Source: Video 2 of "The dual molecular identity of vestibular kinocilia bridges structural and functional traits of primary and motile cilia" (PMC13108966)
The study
The authors compare gene expression in cochlear and vestibular hair cells of adult mice, and examine the structure and behaviour of the kinocilium. The kinocilium is the single microtubule-based cilium linked to the actin-rich stereocilia of each vestibular hair bundle; it has long been classed as a specialised primary cilium.

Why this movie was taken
It is one of two live recordings of acutely dissected, unfixed bullfrog inner-ear sensory epithelium. The results text says the tissue is semicircular canal crista; the methods describe saccular macula with otoliths removed, in frog Ringer solution, so the exact organ is unsure. Imaging is transmitted light (DIC, 60x objective, upright microscope), with no fluorescent marker; colour carries no label information. No genetic modification, drug or applied mechanical stimulus is described. Single panel, no labels, clock or scale bar. Related still images were captured at 15 frames per second at room temperature; whether this file plays at that rate is not stated.

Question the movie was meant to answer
Do kinocilia and their hair bundles stay still or move in this preparation, and if they move, in what way?

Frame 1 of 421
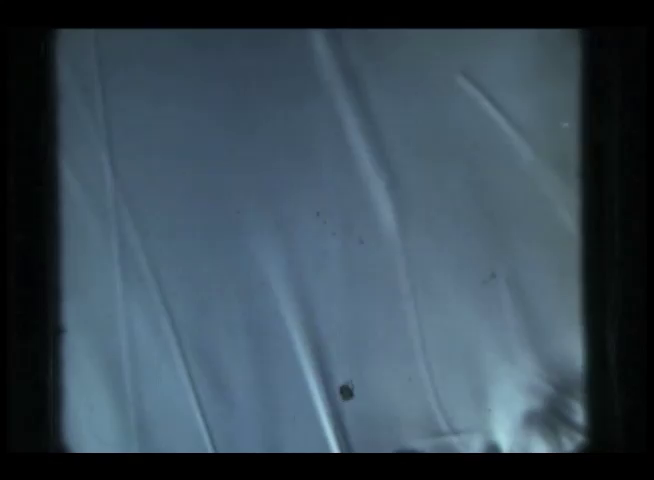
Vestibular hair cells project their sensory bundles from the epithelial surface into the fluid above. Each bundle is a staircase of actin-filled stereocilia joined to one kinocilium, a cilium built on a microtubule axoneme. From other work, deflection toward the kinocilium tightens the tip links and opens transduction channels, and the kinocilium passes force from the overlying cupula or otolithic membrane to the stereocilia. Here several long, slender processes run roughly parallel through the fluid, some tapering or fading as they leave the focal plane. They are probably kinocilia. The thicker central shaft ends bluntly well short of the tissue, so it is probably not a stereocilia bundle, which would be rooted in the cell surface; kinocilia lying together, or a strand of overlying matrix, would fit better, though DIC cannot separate actin from microtubules. Such long processes would suit a crista better than the short bundles typical of the saccule, but without a scale bar this stays a guess. The dense tissue in the lower corner is probably the epithelial edge, where shorter processes crowd together.

The cells are unfixed and receive no described stimulus. If the kinocilium is only a passive primary-type cilium, it should stay still apart from drift, flow or thermal jitter; dynein-driven axonemal bending should instead give repeated, local strokes. Most shafts are now straight or gently curved, and a single frame cannot show whether any is beating.

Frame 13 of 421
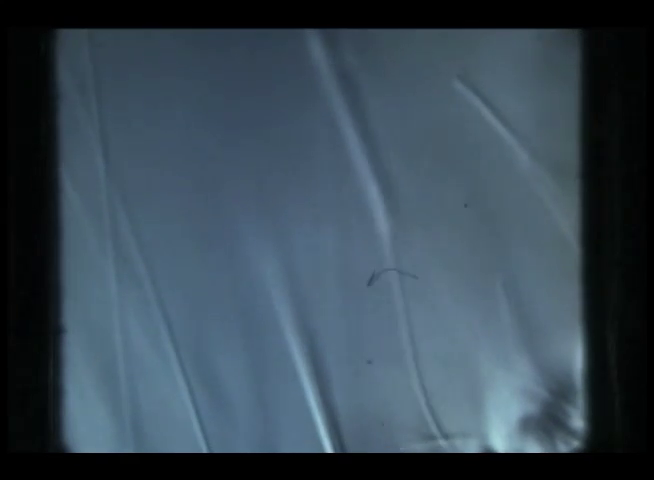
One process is moving on its own, the first sign that a kinocilium here may be actively bending. The thin segment of the central process, between its thicker shaft and the tissue edge, first bows into a deeper, sharply focused curve. Its end near the tissue then drops out of view while the part beside the shaft is still sharp, and within a frame or two almost all of it is gone. A faint strand appears briefly to the side, toward the short neighbouring process, before the segment returns close to its starting shape. The excursion probably sweeps sideways as well as along the viewing axis. The thicker shaft and neighbouring processes barely change beyond a slight shared shift, which argues against bulk flow or stage drift as the main cause.

Local bending is what axonemal dyneins sliding microtubule doublets would produce, but one cycle does not establish a rhythm, and a local current or tug at the tissue remains possible. The end near the tissue leads the departure, which hints that the base lies there, but one stroke cannot settle it. The dark curved fibre now crossing the shaft is probably dust, not a cilium.

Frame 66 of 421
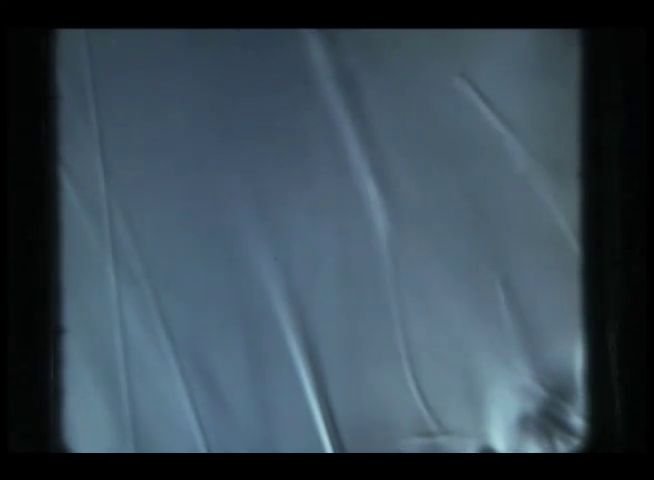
The central kinocilium beats four times in this interval, so the earlier excursion was the first of a rhythmic series. Each time its thin segment returns, settles into a sharp, deep curve, holds it for several frames, and is abruptly lost. The departures are 11 to 15 frames apart. After one of them the kinocilium is clearly visible on its far side: a short stretch beside the tissue first, then a bowed strand further out. It then swings back to the shaft's edge and curves again, as it is doing now.

This quick departure followed by a slower return and a hold resembles the asymmetric stroke of motile cilia, probably driven by axonemal dynein. The short neighbouring process does not beat, which makes bulk flow less likely. The oblique long process on the tissue side rocks slightly in the same rhythm, so movement may be passed to it through the fluid or a shared attachment. Passive flutter in a local current is not excluded. Specks last only one image, so they cannot serve as flow tracers.

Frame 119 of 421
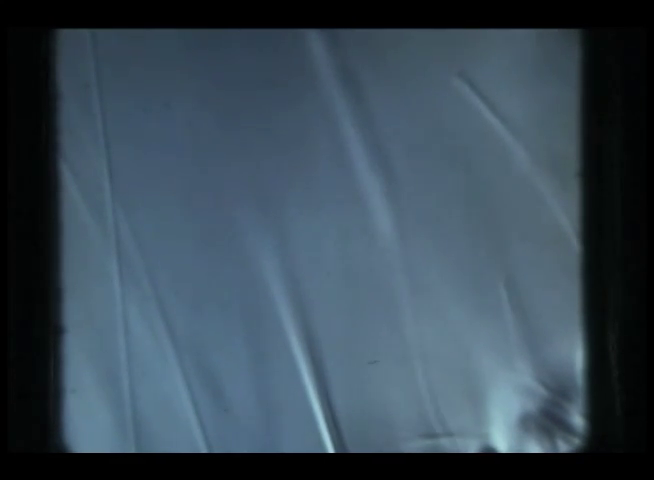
The central kinocilium completes four more beats of nearly the same shape, so its motion is a stereotyped beat rather than irregular flutter. Each cycle brings the thin segment to the shaft's edge, deepens it into a sharp curve, then removes it from that position. Departures are 11 to 15 frames apart, with no missed cycle. Such reproducible bends fit cyclic dynein-driven sliding of axonemal doublets; thermal jitter would be smaller and less repeatable.

The end of the thick shaft sharpens and blurs with each cycle, and the two look continuous in the deep bends. The outer part of the kinocilium probably comes to lie against the shaft in every beat and may tug it slightly. The oblique long process on the tissue side also rocks at the beat rhythm, by about a tenth of the kinocilium's own sweep. The short process stays almost motionless, again arguing against shared flow or focus drift as the cause.

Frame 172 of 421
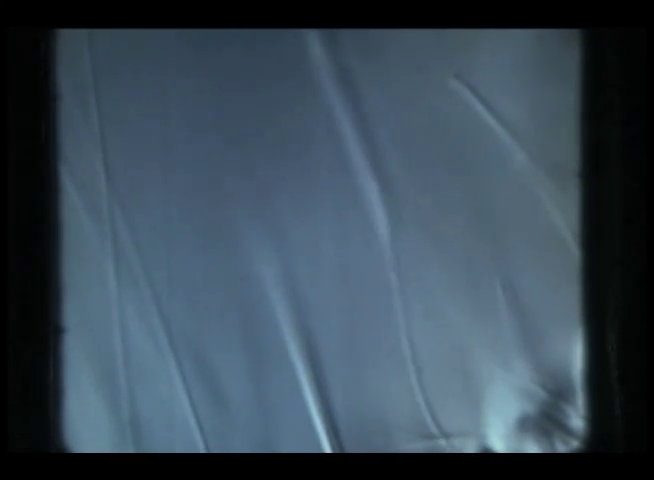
The central kinocilium sustains its beat through four more cycles, 11 to 15 frames apart. That regularity favours an internal oscillator; from other work, dynein activity switches between opposite sides of the axoneme as a cilium beats [PMC6249098]. The deep curve has almost the same shape each time. Whether the thin segment looks lost, faint or gently bent depends on where in the cycle a frame falls.

A faint, blurred strand again lies well to the side, toward the short process, after the kinocilium leaves the shaft, so the stroke sweeps sideways as well as in depth. In the deep curves the thin segment leaves along one side of the shaft's end, beside a short blunt tip, as expected if it comes to lie against the shaft from outside and then swings clear. The short process shows no beat, and the oblique process follows the rhythm only weakly, so beating is not evident in every process here.

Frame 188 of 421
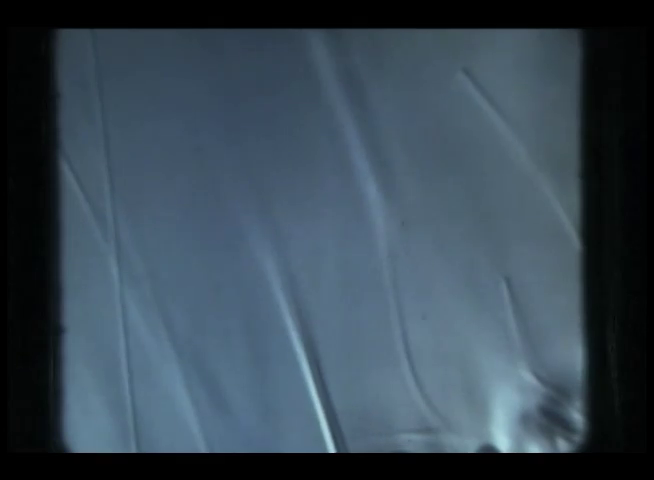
The central kinocilium completes a full beat, and closer sampling shows its order. The thin segment bends from a gentle line into a deep curve, its end near the tissue swings further aside and fades, and the part beside the shaft is the last to go. A faint strand then lies on the far side, and the kinocilium returns as a faint, straighter line and curves again, about 13 frames after the previous curve. The beat rate in seconds stays unknown because the playback rate is unstated.

The end near the tissue leads, so the bend probably travels outward from the epithelium, as in most motile cilia, where bends run from base to tip [PMC9536576]. This makes the tissue end the likely base, though tilt through the focal plane could add to the lag.

A slower change now affects many processes: the short process near the tissue sharpens, the thick shaft blurs, and the far pair shift. This is probably focus or tissue drift, so shaft blurring alone is weak evidence that the kinocilium pulls on it. The thin segment recovers its curve while the shaft stays blurred, so drift does not explain the beat.

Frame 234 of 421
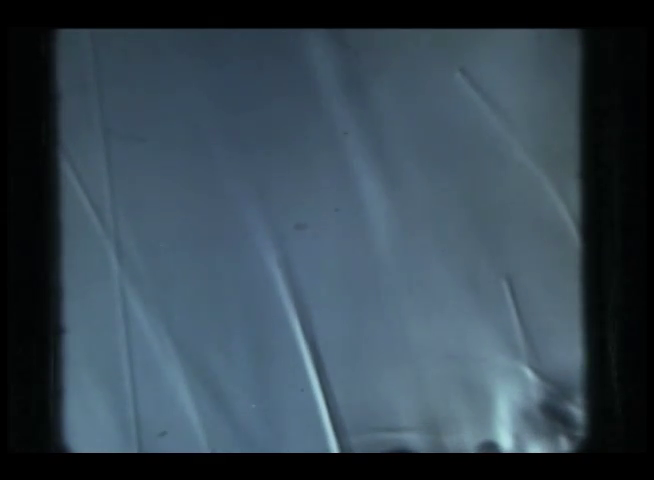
The central kinocilium keeps its rhythm through a change in focus, beating four more times with departures 12 to 15 frames apart. Its thin segment returns to the shaft's edge, curves and is lost in each cycle, although the last curve is fainter because the focal plane is moving away from it. The tip of the short process sharpens when the thick shaft blurs and the reverse, which fits a reversible shift in focus or tissue depth. That shift cannot account for the beat: the thin segment vanishes while the shaft is fairly clear, then returns while the shaft is blurred.

The spacing hardly changes while the preparation moves, so the timing comes from the kinocilium and not from refocusing, as a dynein-driven oscillator would predict. A faint arc near the base of the short process has come into view late in the interval. It holds its place while the kinocilium curves and leaves, so it is probably separate tissue coming into focus. The oblique process again rocks slightly with the beat.

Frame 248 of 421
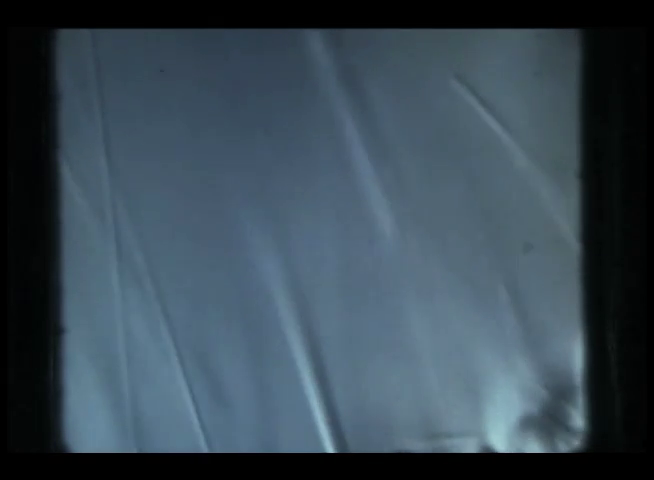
The central kinocilium is still beating, and a spell of steady focus shows this cleanly. While the short neighbouring process stays sharp and in place, the kinocilium's thin segment goes from invisible to a faint, gently curved line below the shaft's end, then fades again about 13 frames after its previous departure. A depth shift of the whole preparation would have altered the neighbour too, so the kinocilium itself swung in and out, as dynein-driven bending would produce. The curve is only faint this time because the focal plane now lies away from the kinocilium, as the blurred shaft also shows, so a shallower bend cannot be inferred.

The faint arc by the short process remains while the thin segment comes and goes, as separate tissue would.

At the end, the short process blurs as the thick shaft sharpens and the far pair change clarity. This is a shared focus or tissue shift, so any trace of the thin segment there is weaker evidence of beating.

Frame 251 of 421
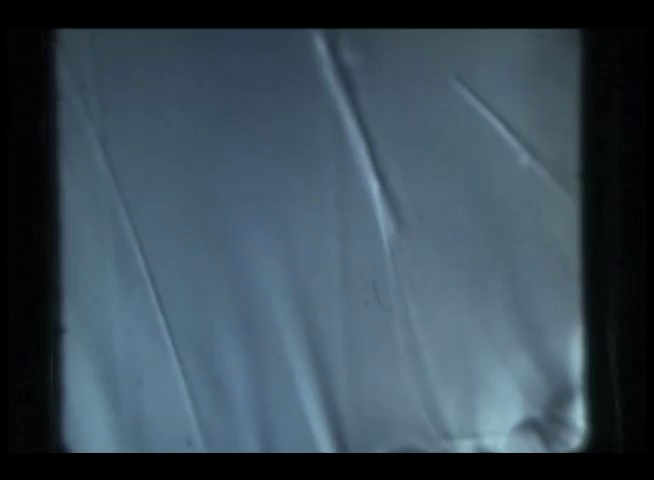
The central kinocilium comes back into view within a few consecutive frames, at about the time its next beat is due, but the whole preparation shifts in depth at the same moment. Its thin segment is nearly invisible for two frames, appears as a faint line below the shaft's end, then is clear as a gentle curve running to the tissue. As it appears, the thick shaft sharpens, the short process blurs, and in the far pair one process fades while its partner sharpens. Tissue or focus movement could therefore explain much of this return, and taken alone it is poor evidence for active bending.

In the last frame the thin segment is doubled, with two faint lines running side by side toward the tissue. That could be the kinocilium recorded at two positions of its stroke within one frame, a second slender process, or both edges of one fibre in DIC. The segment again leaves along one side of the shaft beside a blunt tip, fitting a kinocilium that lies against the shaft and is free below it.

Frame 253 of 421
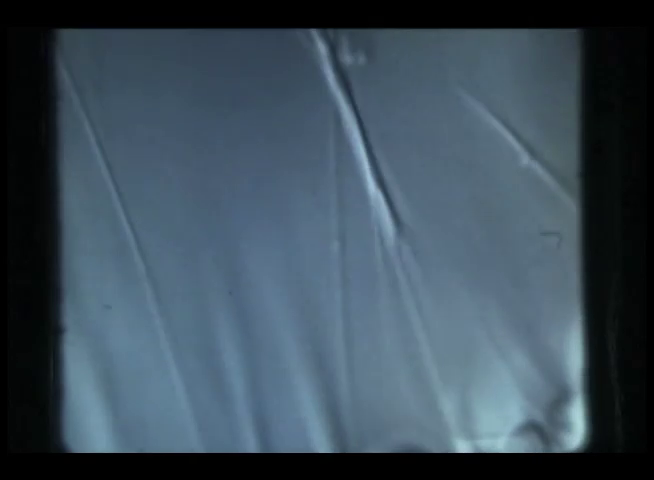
The preparation is still shifting in depth, and the new focal plane suggests that the central structure contains more than one slender process. Two thin lines leave the shaft's end and persist in all three frames, separating further until one runs nearly straight to the tissue and the other fades beside it. This makes one kinocilium caught at two stroke positions an unlikely explanation for the doubling. The shaft is probably a cluster of kinocilia, or of kinocilia and matrix, that splays here, with one member free to swing and another held straight.

The straight line need not be a bent kinocilium that straightened; it is more simply a second strand brought into focus. The shaft sharpens, the tip of the short process blurs, the far pair exchange clarity, and a separate upright fibre emerges beside the shaft, all as expected from a shared focus or tissue shift. Three frames cannot show which strand beats. The earlier rhythm is not weakened, because its regular curves were seen while the focus was steady.

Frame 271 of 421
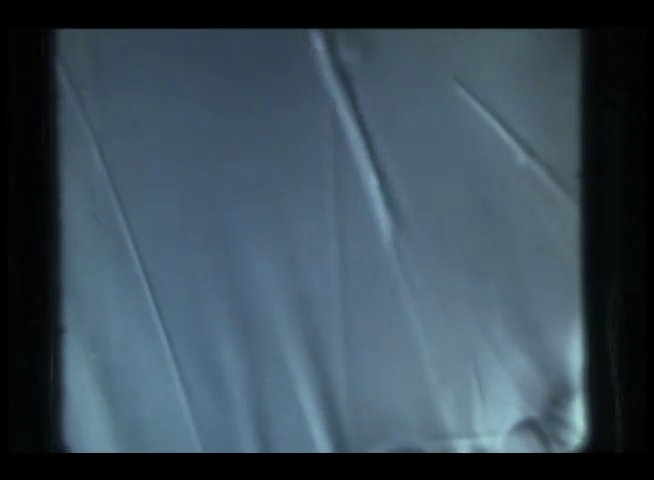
The central kinocilium keeps beating in the new focal plane, beside a neighbour that does not. The brighter strand runs almost straight from the shaft to the tissue throughout and barely moves. Its fainter companion is the mobile one: it lies splayed from the shaft's end, disappears, shows briefly as a thin line on the opposite side of the shaft, then returns to its first side and splays again before being lost. One such cycle takes about 14 frames, close to the earlier rhythm, so there is no pause. The low contrast reflects the focal plane, which now favours the still strand.

The upright fibre sharpens and blurs, the long process on the far side does the reverse, and the tip of the short process becomes clearer at the end, so focus or tissue depth moved one way and back. That shift does not explain the companion, which changes sides while the straight strand stays sharp. A moving kinocilium beside a static one in the same cluster argues for a local motor, probably axonemal dynein. As the companion leaves again, a short, thin strand appears near the tissue on its far side, probably the kinocilium's lower part beginning the next swing.

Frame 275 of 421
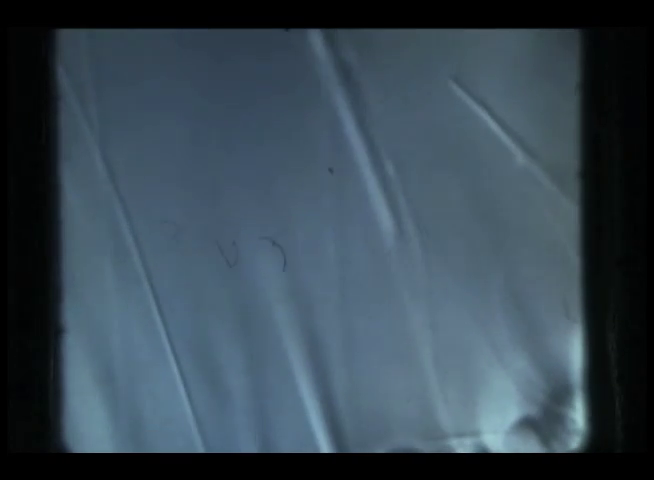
The central kinocilium swings through the far side of its stroke, and consecutive frames show the bend moving away from the tissue. The short strand seen near the tissue is replaced one image later by a bowed line further out, and then by a slender process running beside the thick shaft and past its blunt end. Its lower part meanwhile draws back toward its starting side as a soft line running to the tissue. The order of these positions fits a bend starting at the epithelium and travelling outward along one kinocilium, as dynein-driven axonemes in other cilia usually do.

Depth changes at the same time: the shaft's edges soften, the upright fibre dims and a faint companion emerges beside the far long process. That could change how clearly each part is seen, but it would not carry a strand outward step by step. The process beside the shaft does not mark a fixed second cilium here, since a similar line appeared and left in the previous cycle. The straight strand below the shaft fades as the focal plane leaves it. Some successive frames are identical down to their specks, so frame counts slightly overstate the number of distinct images in a beat.

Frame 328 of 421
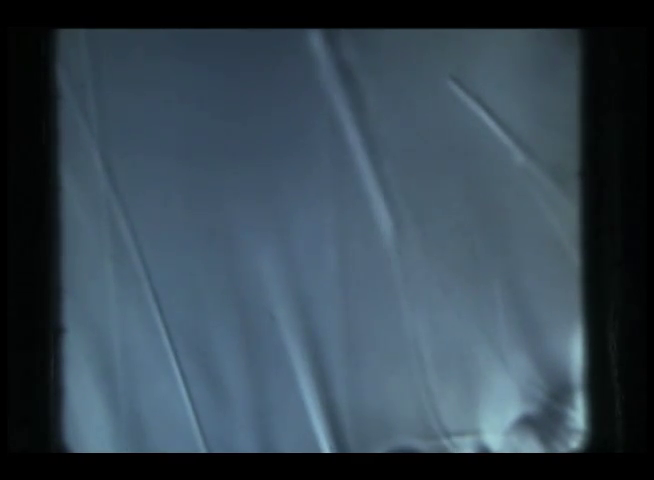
The central kinocilium beats five times in this interval, now about 10 to 12 frames apart and so faster than the 13-frame rhythm before the depth shift. Each cycle has the same order. The thin segment draws up to the shaft's edge, deepens into a sharp curve and holds; its tissue end then leaves first. A strand appears beside the tissue, bows outward on the far side, and sweeps back to the shaft. The far-side strand is therefore the same kinocilium, and its path back is continuous.

The short process and far long process stay nearly unchanged, which argues against a depth change of the whole preparation. The oblique process on the tissue side still rocks slightly in time, but shows no stroke of its own. As the curve forms, the shaft's end sharpens and appears split, because the kinocilium lies against it and then diverges. Axonemal dynein is the probable motor. The faster rhythm could reflect a change in dynein activity or in load on the cilium, or a change in recording speed, and localised flow is not excluded.

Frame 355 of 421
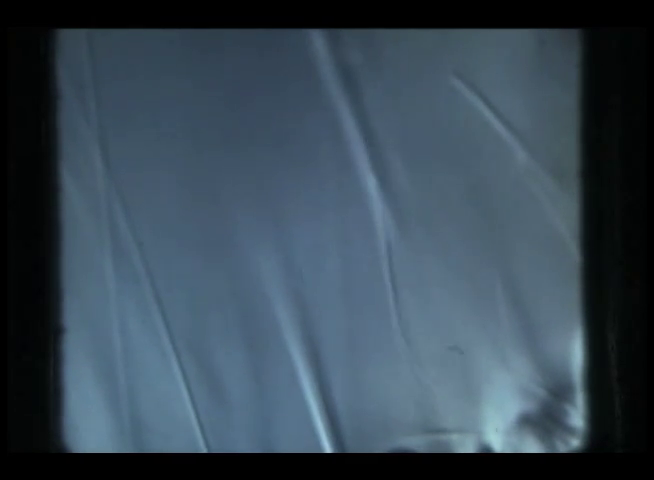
The central kinocilium completes two beats and starts to leave on a third, 9 to 12 frames apart, and the bend reaches up alongside the thick shaft. From a faint, straighter line its thin segment forms a sharp, deep curve and is lost from the tissue end first. A strand then lies well aside, angled toward the tissue edge, and its upper part reaches along the outer side of the shaft before the line returns. The short process stays in place and nearly as clear throughout, so local bending, probably dynein-driven, explains this better than a shared focus change.

The shaft's end splits while the kinocilium is curved beside it and closes to a blunt tip when the kinocilium swings away, while the tip hardly moves. This supports a mobile kinocilium beside a stiffer cluster, rather than a whole bundle swinging. The side position follows every deep curve within a few frames, so it is the far side of the stroke and not chance overlap with tissue.

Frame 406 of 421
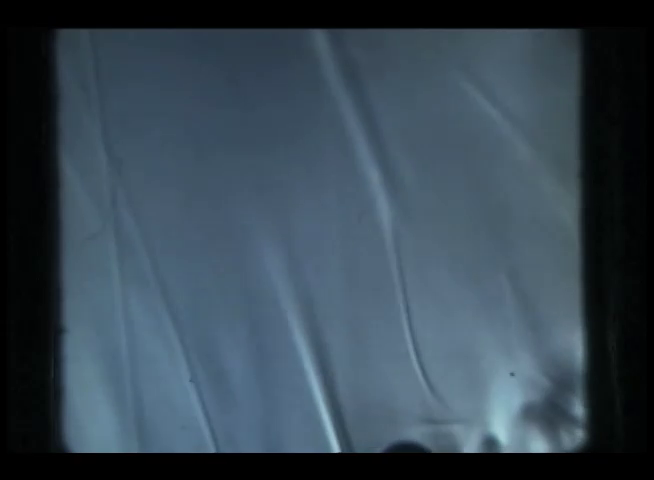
The central kinocilium goes through four more beats, 10 to 11 frames apart, and is deeply curved again at the end. Each time it sweeps in from the far side as a faint line to the tissue, curves against the shaft, and then departs. A frame in which it is sharp only near the shaft falls at the departure: the tissue end has already swung away while the outer part has yet to follow. The bend therefore runs from the tissue toward the shaft. Bends in most other motile cilia run from base to tip [PMC9536576], so the kinocilium's base is probably at the epithelium. A base moved by the tissue and dragging the rest behind it could give a similar lag, so dynein remains an inference.

The short process and far pair stay nearly unchanged until the final curve, so these bends are local. The shaft's end again splits as the thin segment sharpens and closes to a blunt tip as it vanishes. By the end, the short process has blurred and the tissue has shifted, so that last deep curve is less cleanly separated from movement of the preparation, although it arrives on time.

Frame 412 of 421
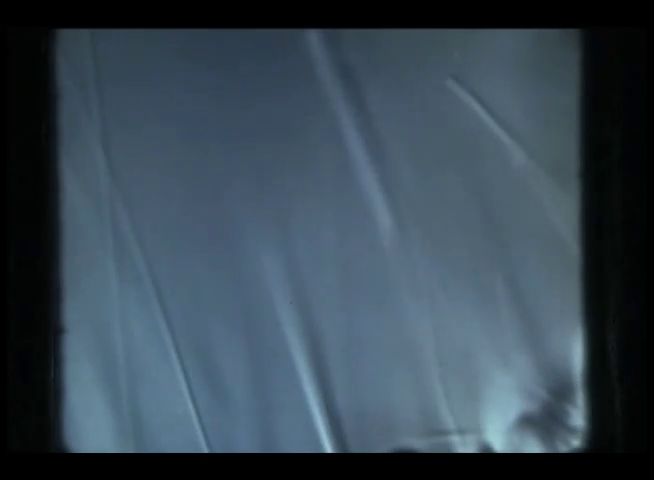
The central kinocilium leaves its deep curve and swings aside within a few frames, and consecutive frames show the order. The thin segment deepens slightly, its end reaching further along the tissue. It then fades from the tissue end first while staying sharp beside the shaft, vanishes, and reappears as a faint, blurred strand lying aside. Finally a faint, straighter line runs from near the shaft to the tissue. The short process changes little until the segment is lost, so the departure is local, probably a dynein-driven sweep sideways and in depth. By the end its tip has sharpened, the shaft has blurred and the tissue has shifted, so the last line could partly reflect refocusing.

The departure is quick compared with the time spent in the curve, which gives the beat a fast stroke and a slower return and hold. The tissue end again leads and the part by the shaft follows, in keeping with a base at the epithelium and a bend travelling outward.

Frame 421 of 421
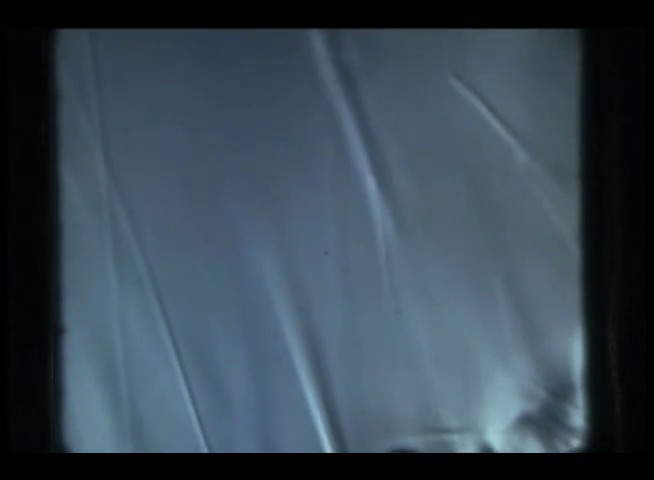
The central kinocilium runs through one more bend and recovery, so it is still beating as the recording ends. Its faint, straighter line is lost, returns as a gentle curve sharpest toward the tissue, deepens and sharpens up to the splitting end of the shaft, then fades from the tissue end first. The short process stays sharp and in place throughout, making this one of the cleaner local bends and weakening shared refocusing as a cause.

The part near the tissue both enters and leaves the curve before the part by the shaft. That lag has the same sign in the earlier beats, so the bend most likely travels from the epithelium outward, with the base at the tissue; tilt through the focal plane could add to it.

This departure comes about 10 frames after the last, in keeping with the recent rhythm. Overall, this kinocilium beats rhythmically and without an evident pause, with no described stimulus, probably by axonemal dynein. The oblique process rocks slightly in time with it, and other neighbours show at most traces of the rhythm. Local flow remains untested.

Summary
Vestibular hair cells carry a bundle of actin-filled stereocilia linked to one microtubule-based kinocilium. From other work, deflecting the bundle toward the kinocilium opens transduction channels. Here one slender central process, probably a kinocilium, beats rhythmically with no described stimulus, about 35 times in 421 frames. In each beat it holds a deep curve against a thicker shaft, leaves abruptly, tissue end first, appears on the far side a few frames later, and sweeps back more slowly. The sideways sweep is about a quarter of the visible thin segment's length. Beats are about 13 frames apart to frame 217 and about 10.7 frames apart from frame 281. Between about frames 227 and 275 the focus or tissue depth shifts. The beat continues through this: in frames 251–275 the mobile strand changes sides twice beside a second strand that stays straight. Axonemal dynein sliding microtubule doublets is the likeliest motor, and kinocilia have the 9+2 axoneme common in motile cilia [PMC9247359], but nothing here tests the motor. Every fifth frame repeats the one before it. If the distinct images were taken at 15 per second, the rate given for related stills, the beat would be about 1.4 and then 1.8 per second; the true rate is unstated.

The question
The movie shows that at least one process moves, by a regular, asymmetric beat that sweeps sideways and probably in depth. The best evidence is the unbroken rhythm, including through focus shifts, and the repeated path in frames 281–400 while the short neighbouring process stays in place. The tissue end leads the part beside the shaft by about three frames on departure, which fits a base at the epithelium and a bend travelling outward. The thick shaft is probably a cluster of kinocilia or matrix, not a stereocilia bundle, because it ends short of the tissue. Its contrast changes with each beat, but no stereocilia are resolved, so movement of a hair bundle is not shown. The authors' companion recording, Video 1, shows similar repeated bending of a slender process rising from the epithelium. Local flow, passive whipping of a cilium rocked at its base, and tissue damage are untested. In bullfrog saccules, hair bundles themselves oscillate spontaneously [PMC3591416], so the drive could come from the bundle. DIC does not prove that the process is a kinocilium.

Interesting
1. One process beats while a straight strand beside it and the short neighbour do not. The oblique process on the tissue side rocks in the same rhythm, at about a tenth of the amplitude. It may be driven through fluid or a shared attachment, and motility could vary with cell type, maturity or damage. Confidence is high for the difference, moderate for passive coupling, and low for its cause. Particle tracking and fast volumetric imaging with hair-cell type and viability markers would test this.

2. The bend appears to travel from the epithelium outward, as in most motile cilia [PMC9536576], yet most zebrafish ear cilia, including kinocilia, were reported immotile [PMC3555896]. Frog crista kinocilia may therefore retain a working motor. Confidence is moderate for the direction and low for the motor, since focal tilt or a moving base can also give a lag. High-speed recording with the base in view, then dynein inhibition or ATP depletion, would test it.

3. The beat interval shortens by about a fifth after the depth shift near frames 250–275. Dynein activity or mechanical load may have changed, perhaps through calcium or altered contact with the shaft, but recording speed could also have changed. Confidence is high for the change in frames and low for its cause. Timed, focus-locked recording with calcium imaging would separate these.

